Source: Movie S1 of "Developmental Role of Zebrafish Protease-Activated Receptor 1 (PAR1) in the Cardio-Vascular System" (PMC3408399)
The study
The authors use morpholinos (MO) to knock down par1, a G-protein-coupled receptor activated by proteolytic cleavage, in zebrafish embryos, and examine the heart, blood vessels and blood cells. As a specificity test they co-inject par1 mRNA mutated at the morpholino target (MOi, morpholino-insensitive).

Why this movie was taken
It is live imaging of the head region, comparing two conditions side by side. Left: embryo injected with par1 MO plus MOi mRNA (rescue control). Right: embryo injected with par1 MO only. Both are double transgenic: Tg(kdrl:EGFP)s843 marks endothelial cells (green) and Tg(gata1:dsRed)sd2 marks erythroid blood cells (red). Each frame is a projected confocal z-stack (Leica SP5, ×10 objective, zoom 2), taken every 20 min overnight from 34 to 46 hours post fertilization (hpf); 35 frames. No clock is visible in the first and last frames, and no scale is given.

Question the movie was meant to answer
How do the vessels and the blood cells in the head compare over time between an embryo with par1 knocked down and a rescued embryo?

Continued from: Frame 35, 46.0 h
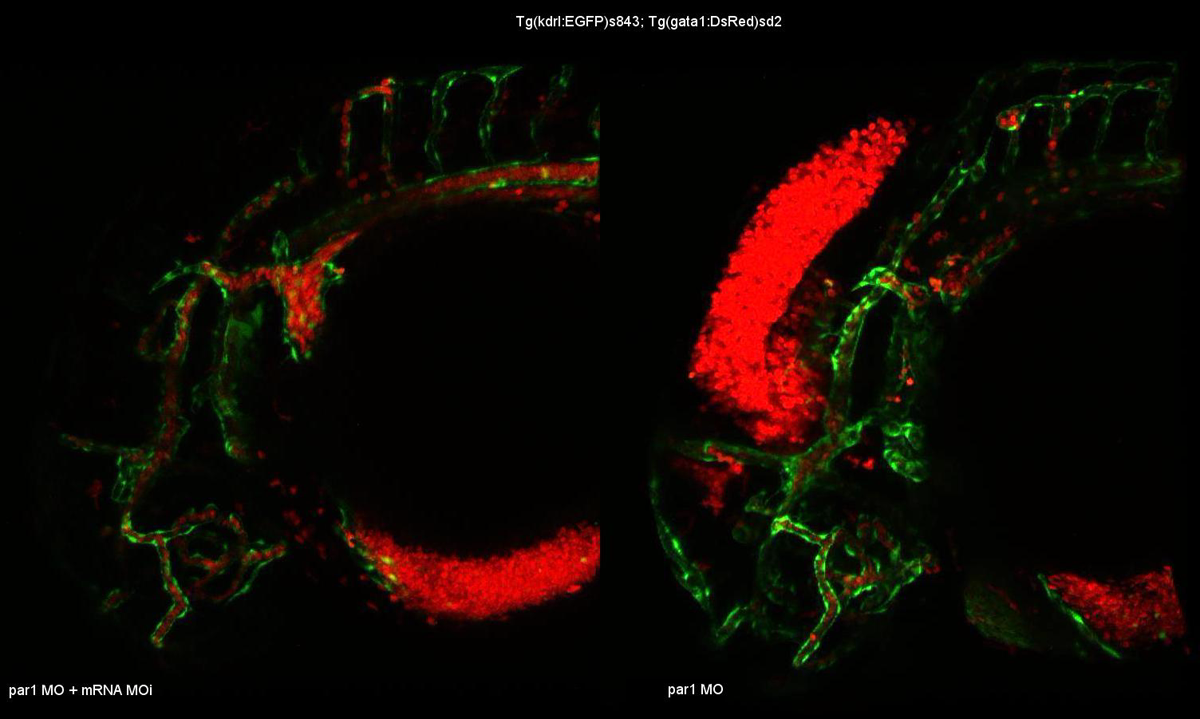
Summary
Endothelial tubes carry erythroid cells from the heart through the head and trunk, and veins return them across the yolk. At 34 h both embryos already have head, eye and intersegmental vessels with erythroid cells in the head, so primary vessel assembly and erythroid differentiation do not need full par1 levels. From 35.8 to 39.3 h the rescued embryo extends a blood-filled branch over the yolk, probably the common cardinal vein, by roughly 40%. The morphant's erythroid cells gather along the matching vein without a comparable branch. Its head vein still sprouts toward the brain, and from 40.4 to 42.5 h its intersegmental vessels take in blood.

At 41.1 h one morphant hindbrain sprout swells into a blood-filled pouch, and loose dsRed-bearing cells appear just beyond it. They persist, then multiply by 42.5 h. By 42.8 h a dense, unlined mass fills a space over the hindbrain, probably the ventricle, the nearby head veins are displaced, and the yolk pool loses cells. The hindbrain mass spreads until about 43.5 h, then nearly holds its shape to 46 h, while a smaller midbrain spill grows until 44.6 h and then thins. Sparse blood remains in the vessels. The rescued embryo perfuses matching sprouts and more vessels without bleeding.

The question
The movie answers this partly. Both embryos form similar main vessels (34.0 h), but two differences stand out. The morphant lacks the rescued embryo's return-vein branch (37.5 and 41.1 h), and it alone bleeds into the head (42.8 h), leaving its yolk pool with about half its pre-bleed erythroid signal (46.0 h), while the rescued pool does not shrink. Erythroid cells are present in both, so the knockdown changes where blood lies more clearly than whether it forms.

The rescue supports a par1-specific effect, but there is one embryo per condition and no uninjected control. Mounting may hide a vein, about 10% of wild-type embryos bled in the brain by 52 hpf in one study [PMC6550036], and 20-min snapshots cannot measure flow or show the rupture.

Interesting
1. The return-vein difference, clear by 37.5 h, precedes the first sign of leakage by about three and a half hours and the burst by about five, so visible blood loss is unlikely to cause it. PAR1 might support endothelial migration, or weak flow might delay the vein. Confidence is moderate to low, because orientation may contribute. Imaging par1 mutants from the yolk side while measuring flow, then restoring PAR1 only in endothelium, would test this.

2. Loose dsRed cells appear beside a swelling hindbrain sprout about 100 min before the burst, just as that sprout takes in blood. The rescued embryo's sprout fills at nearly the same age without leaking, so PAR1 may help new brain vessels withstand their first blood. I am confident of the bleed and moderately confident of its site, but unsure whether every early cell was erythroid. Intravascular dextran, a macrophage reporter and imaging every few seconds would test this.

3. The bleed stops while some circulation persists, so a clot may seal the breach, or pressure across it may equalise. The movie cannot separate these. A fibrin reporter, thrombin inhibition and heart-rate recording could. Because thrombin activates PAR1, it would also help to know whether bleeding lasts longer in morphants than in rescued embryos after a matched laser injury.

